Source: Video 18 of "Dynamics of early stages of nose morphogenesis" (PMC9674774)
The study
The author films living chicken embryos by time-lapse microscopy, after dissection steps that expose the face, and follows tissue movements to study how the nose arises in relation to the eye and mouth.

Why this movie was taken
It is one of a series filming the nasal area at increasing magnification. Single panel, ordinary white light, no staining or fluorescence, so grey levels show only tissue contrast and relief. No treatment is mentioned. Labels in the first frame mark the lens (upper right), the nasal pit (arrow, lower centre-left) and the mouth (bottom right). Listed as magnification 10X on a Nikon Eclipse microscope, though the wide field suggests it could be lower. Scale bar 250 µm. Frame interval and total duration are not known; no clock is printed.

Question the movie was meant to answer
How do the surface and the tissue between the nasal area, eye and mouth change over the period when the nasal pit develops?

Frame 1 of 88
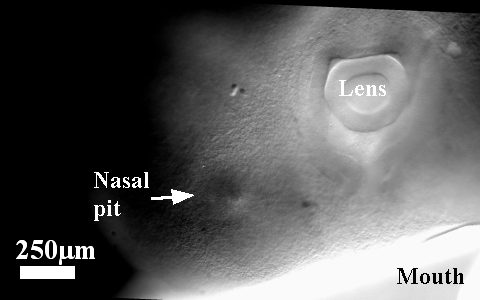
This is the side of a living chick embryo's face, where the nose, eye and mouth take shape within a few hundred micrometres of one another. A thin ectodermal sheet covers loose mesenchyme, much of it derived from neural crest, over the forebrain and optic cup. In chick embryos generally, the nasal placode is a thickened patch of this ectoderm. Its cells elongate, narrow at their apices and bend the sheet inward, while the surrounding mesenchyme proliferates and raises the nasal rims. The pit's lining later gives rise to olfactory neurons. The film asks how tissue between these organs moves as the pit develops, and whether that movement helps shape it; local cell-driven bending and tissue-scale pulling are both possible.

At the start, the eye is further advanced than the nose. The lens is a sharply bounded, rounded body with a concentric inner contour, probably its cavity or the inner limit of its wall, and the pale notch on its mouthward side is probably the optic fissure. The nasal pit is only a diffuse, shaded area without a crisp rim, suggesting a shallow depression, although uneven lighting makes its depth uncertain. Finely granular tissue runs unbroken from pit to eye and down to the mouth edge, so no deep groove yet clearly separates them.

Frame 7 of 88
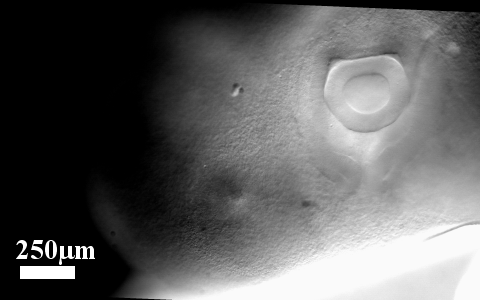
The nasal region has barely changed shape, but little time has passed: frames 1 to 6 hold one still image, so this interval contains a single time step and says nothing about how slowly the placode bends. The pit is still a diffuse hollow with no crisp rim.

Even in that one step the face moves slightly. Ectoderm between pit and forebrain shifts about 6 µm toward the eye, the pit about 4 µm and the ectoderm nearest the eye about 2 µm, while the lens outline holds its place. The pair of small marks on the face goes with the surface by about 7 µm. The sheet is therefore probably sliding or compressing slightly toward the eye, though a small roll of the head would look similar, and so short a shift does not tell us whether the pit or the eye drives it.

With its label gone, the lens shows a closed inner contour, which fits a vesicle with a cavity or a distinct core. The tissue bridge from pit to eye and mouth remains continuous.

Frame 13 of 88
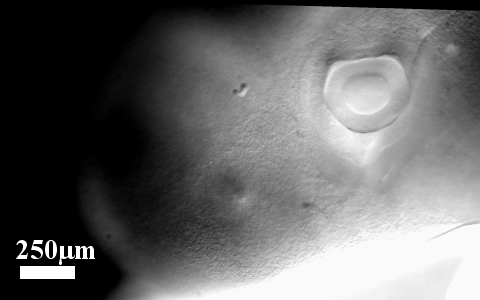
The front of the head is advancing away from the eye while the nasal ectoderm shifts toward it, so the face is stretching or rolling rather than sliding as a single sheet. The rounded front margin moves outward by about 35 µm. The ectoderm moves the other way by an amount that falls toward the eye and mouth: about 25 µm between pit and forebrain, about 15 µm at the pit, and 5-6 µm beside the eye and along the mouth. The lens stays put.

Near the pit the sheet is thus shearing, and it shortens by about 2-3% along the line from front to eye. Forebrain expansion with mesenchymal growth could push the front outward, but a slight roll of the head would also give opposite motions at different depths. The dark spot near the front margin moves about 20 µm outward as the tilt of the image border changes, so it may be dust rather than tissue. The paired marks turn about each other as they drift, so they are weak tracers of the ectoderm.

The pit remains broad and rimless, and its shading lightens as the scene brightens, so invagination has not clearly advanced. The tissue just below the optic fissure loses its sharp contours, and a line behind the eye sharpens, which could be a change of focus as the head shifts.

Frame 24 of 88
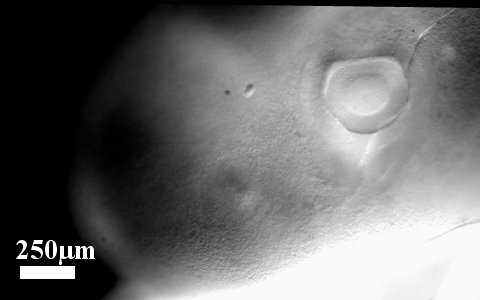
The front of the head keeps advancing while the nasal ectoderm creeps toward the eye, so the opposed motion persists. The forward margin moves out by roughly 40 µm. Ectoderm between pit and forebrain shifts about 20 µm eyeward, the pit about 11 µm and the tissue beside the eye about 6 µm, while the lens stays nearly fixed. Forebrain enlargement and mesenchymal growth probably contribute, although head roll is still possible. Much of the motion falls early in the interval, so the creep is already slowing.

The paired marks separate, opening their gap from about 30 to 100 µm. The one drifting eyeward moves about 23 µm, close to the ectoderm around it, so it probably rides on the embryo. The other drifts frontward in step with the spot near the front margin, so both may be dust in the optical path rather than tissue.

Behind the eye, a line sharpens until it meets the lens margin, and the pale wedge at the optic fissure resolves toward a single oblique streak. A small dark patch between the pit and the tissue below the eye fades. The ectoderm may be creasing or smoothing there, but the lens contours soften too, so refocusing could explain all of these. The pit remains shallow-looking and rimless, so surface displacement is visible without clear invagination.

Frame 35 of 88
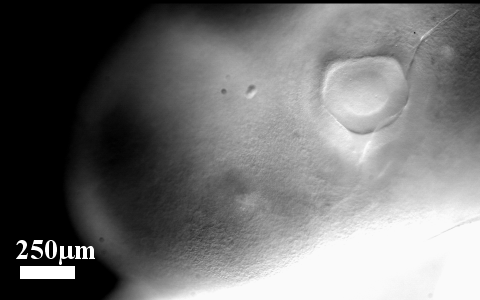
The front of the head is still advancing, but the eyeward creep of the nasal ectoderm has stopped, so growth pushing the front outward now explains the motion better than a steady opposed shear. The forward margin gains roughly 20-25 µm. The ectoderm around the pit no longer moves toward the eye and instead settles about 5 µm toward the mouth. The enlarging forebrain and proliferating mesenchyme beneath the ectoderm probably supply the push, although a small head roll could still add to it. The shifting tilt of the image border suggests the frames were aligned after filming, so the lens may look fixed partly because it served as a reference.

The paired marks keep separating, from about 100 to 125 µm, mostly because the rounder one drifts frontward with the border like dust, so their gap does not report stretching of the sheet.

The pit stays broad and rimless, with fainter shading, and shows no clear invagination. The dark patch between pit and eye is now only a broad shaded band. Granular relief sharpens over the lens while nasal texture blurs. The streak at the optic fissure thins without closing visibly, and the lens's inner contour fades along one side, so refocusing to a more superficial plane is more likely than structural change.

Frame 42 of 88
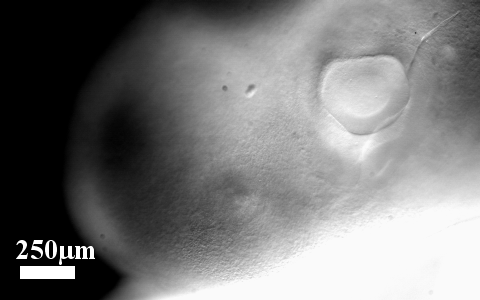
The nasal ectoderm reverses direction and now creeps away from the eye, while the front of the head almost pauses. Ectoderm toward the front of the face moves about 13 µm frontward and that between pit and forebrain about 8 µm; the pit moves about 5 µm frontward and 6 µm toward the mouth, and tissue beside the eye almost nothing. The surface around the pit lengthens by roughly 2-3% along the front-to-eye line, the opposite of its earlier shortening. The forward margin gains no more than about 5 µm. Growth of the forebrain and mesenchyme beneath could spread the sheet, but a slight roll of the head back again would also do so, and refocusing in this interval makes the exact amount uncertain.

The spot near the front margin and the rounder of the paired marks instead shift about 15 µm toward the forebrain as the image border moves, against the tissue beside them, so they are probably dust.

The lens looks some 10 µm wider, which might be growth but is close to the blur of its edge. Below it, the fine line crossing the lens margin disappears and the fissure streak becomes shorter and broader. The fissure lips may be rearranging, but surface texture sharpens over the same interval, so refocusing is likelier.

The pit stays broad and rimless, so placode bending is still not detectable.

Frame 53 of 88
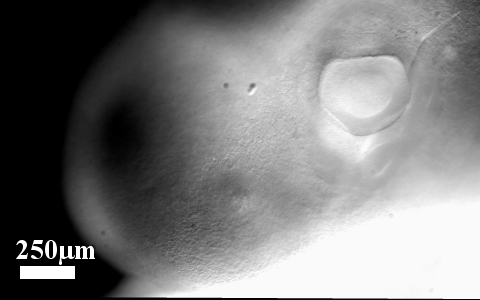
The nasal ectoderm keeps spreading away from the eye, slowly and without folding. Ectoderm nearest the front of the face moves about 14 µm toward the front and mouth, the pit and the tissue above it about 5-6 µm, and the tissue beside the eye hardly at all, so the surface around the pit lengthens by about 2% along the front-to-eye line. The front margin gains only 5-10 µm. Growth of forebrain and mesenchyme beneath the sheet could spread it, although a slow head roll would also change its apparent length.

Two specks over the empty bright area beyond the mouth edge shift about 10 µm toward the forebrain as the frame border rises, and the spot near the front and the rounder of the paired marks move much the same way. All four are probably dust in the optical path, and their motion reports the alignment of frames on the eye, not the face.

Around the pit and toward the eye the ectoderm keeps its fine bumpy relief, but the pit is still broad and rimless.

Below and behind the lens, a curved contour, probably the optic cup rim, becomes easier to follow from the fissure streak. The cup may be reshaping there, though a focus change would also reveal it.

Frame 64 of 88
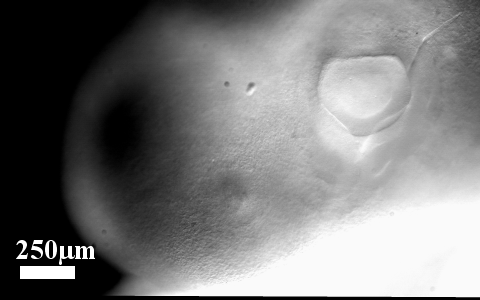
The pit now gives its first modest hint of deepening, while movement of the face around it dies down. Over the later part of the interval its floor darkens from about 80% to 77% of the surrounding brightness, beside a bright patch, as a steeper-sided depression would under oblique light. Placodal cells may be bending the sheet locally. The small speck just above the pit moves only about 7 µm, ectoderm nearer the front about 8 µm frontward, and the front margin about 5 µm. The surface around the pit still lengthens by about 1%, so no tissue is seen converging on the pit. The bumpy texture nearby changes little, but the forebrain shadow also darkens, so a change of lighting remains possible, and no rim has formed.

The front spot, the rounder paired mark and the speck beyond the mouth all shift together by about 7-8 µm with the frame border, strengthening the view that they are dust. The other mark moves about 8 µm frontward instead, like the ectoderm near it, so it probably sits on the embryo.

The lens and the fissure streak keep their shapes, with no visible fissure closure.

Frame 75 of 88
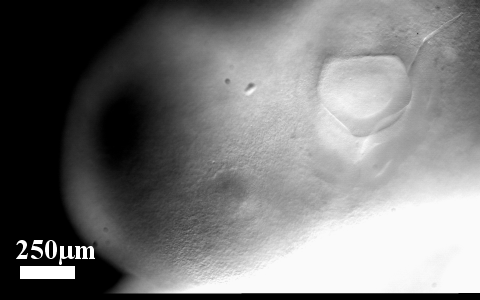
The nasal placode now forms its first recognisable rim, and does so quickly, so the earlier hint of deepening looks more like real invagination. A thin, curved edge appears at about frame 66 on the side of the pit facing the forebrain. Its contrast more than doubles within five or six frames and then persists, with a slightly darker hollow just inside it. Placodal cells narrowing at their apices would probably bend the sheet into such a fold, and mesenchyme heaping up beneath the rim could add to it. An onset this quick after a long quiet spell could mean that tension built up before the sheet folded, but the surface does not report force. The pit still grades smoothly into the face toward the mouth, so the bending is asymmetric.

The fold seems local: the small speck just outside it stays within about 5 µm, ectoderm near the front moves only about 5 µm, the surface around the pit changes length by less than 1%, the lens keeps its shape, and the front of the head gains only about 5 µm. This favours bending at the placode over visible pulling from the eye, although forces need not produce visible movement. Refocusing could sharpen the edge, but neighbouring texture stays equally sharp while the edge appears.

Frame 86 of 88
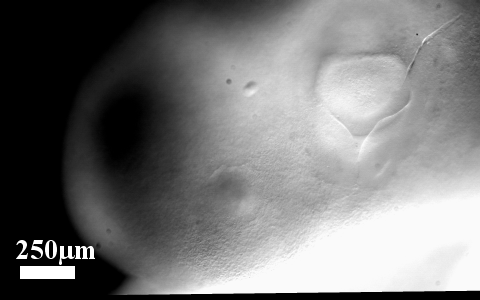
The nasal placode keeps its fold, which becomes more continuous, but the pit gives no further sign of deepening. The rim on the forebrain side, beaded at first, joins into a smoother arc in the same place. Its contrast is greatest around frame 82 and then softens. The floor inside it stays at about 75% of the surrounding brightness and the bright patch opposite is no smaller, so shading does not show a steeper wall. The hollow stands out more by eye mainly because the fine relief around it blurs. Apical narrowing of placodal cells, with mesenchyme supporting the rim, remains the likeliest cause of the fold. The rim persists although the nearby bumpy ectoderm and the speck outside it blur, which argues against focus alone creating it. The mouthward side still has no rim.

The nasal surface drifts only about 3-6 µm frontward, almost as a unit. The front margin gains nothing and sits about 10 µm nearer the eye, no more than the dust shifts, so the fold holds without visible growth or stretching of the face.

At the optic fissure, the pale wedge narrows over several frames into a fine line continuous with the lens-side contour. Granular texture appears over the lens as its inner contour fades, a combination also seen near frame 33, so refocusing to a more superficial plane is likelier than fissure closure. In chick embryos the fissure margins are not found to fuse before stage 27 (PMC6606025), long after olfactory invagination begins around stage 17 (PMC4736041).

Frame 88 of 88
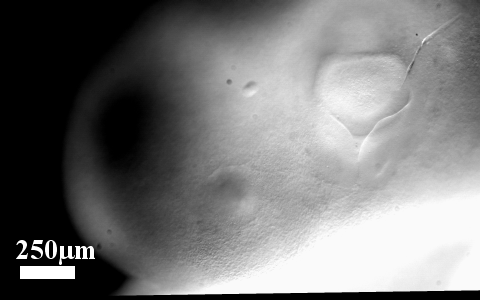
The nasal placode holds its new shape through these last two frames: its forebrain-side fold stays in place, with the hollow and the compact bright patch unchanged in size. The fold looks slightly fainter at the very end, but the fine relief around it softens too, so a small focus change is likelier than the sheet unbending. The lens, the line at the optic fissure and the front margin also stay put. That line's persistence does not show that the fissure has closed.

The film therefore ends with a pit that is probably still shallow, folded on one side and open toward the mouth. The front of the head advanced mainly early, before the fold appeared, and the later bending came with little visible movement nearby. That order fits local shape change in placodal cells, probably helped by mesenchyme beneath the rim. It does not exclude tension from the eye or forebrain, since tissue can carry force without moving visibly.

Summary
The nasal placode is thickened ectoderm over crest-rich mesenchyme beside the forebrain and eye. In chick embryos its cells lengthen and narrow apically as the sheet invaginates (PMC4736041), while growing mesenchyme is thought to raise the rims. This movie shows only the surface, and with no known frame interval, frame number is the only clock; the first six frames are one still image.

From frames 7 to 35 the front of the head advances by roughly 100 µm, then slows to a near halt. Until about frame 27 the nasal ectoderm moves the other way, toward the eye: some 45 µm between pit and forebrain, 20-25 µm at the pit and about 12 µm beside the eye. From about frame 35 to 64 it reverses and spreads away from the eye. Forebrain and mesenchymal growth probably contribute, but head roll could also produce both phases. The front spot and the rounder paired mark are probably dust.

The placode remains a diffuse, rimless hollow through frame 53 and darkens slightly by frame 64. A forebrain-side fold then appears within a few frames from about frame 66, smooths, and persists to frame 88. The pit ends probably still shallow and open toward the mouth.

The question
The movie answers partly. The surface between nose, eye and mouth stays continuous, and no deep groove forms; a shaded band between pit and eye could be the faint furrow the author describes below the nostril. Around the pit the surface first shortens by about 3% along the front-to-eye line, then lengthens by about 6% up to frame 64, and then changes by less than 1% as the fold appears. So a compression toward the eye is seen early, but no convergence of surrounding tissue accompanies the rim. That order favours local bending, but does not exclude tension from eye or forebrain.

The evidence for the fold is fairly good because neighbouring texture stays equally sharp as it appears and the fold later outlasts blur. Depth, cell shape, forces and rates cannot be read. The mouthward tissue edge becomes lost in brightness, so change there is unresolved.

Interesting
First, the pit rim forms only on the forebrain side, and quickly. Two neighbouring videos of other embryos show a rim on the same side, so the asymmetry is probably real. Placodal contraction or mesenchymal support may be stronger there; oblique light may still hide another rim. Sections stained for F-actin and phospho-myosin, with proliferation labelling on both sides, would test this.

Second, the outline called the lens widens from about 390 to 425 µm, and its inner contour from about 215 to 270 µm, between frames 7 and 73, both with sharp contours; it also becomes more angular toward the fissure. Lens growth is possible, as is reshaping of the optic cup margin or a change of viewing angle. Confidence is moderate; optical sections with crystallin and Pax2 labelling would separate them.

Third, a line behind the eye, visible early, is strongest near frames 24-35, weakens by frame 73 and returns by frame 88. The fissure streak is likewise thin near frame 33 and again at the end. Both sharpen when grain over the lens does, so they probably follow focus. Fissure fusion is unlikely this early, since in chick it starts at stages 27-28 (PMC6606025). The line may be an ectodermal crease, vessel or membrane wrinkle. Confidence is low; z-stacks with membrane and vascular labels would tell.

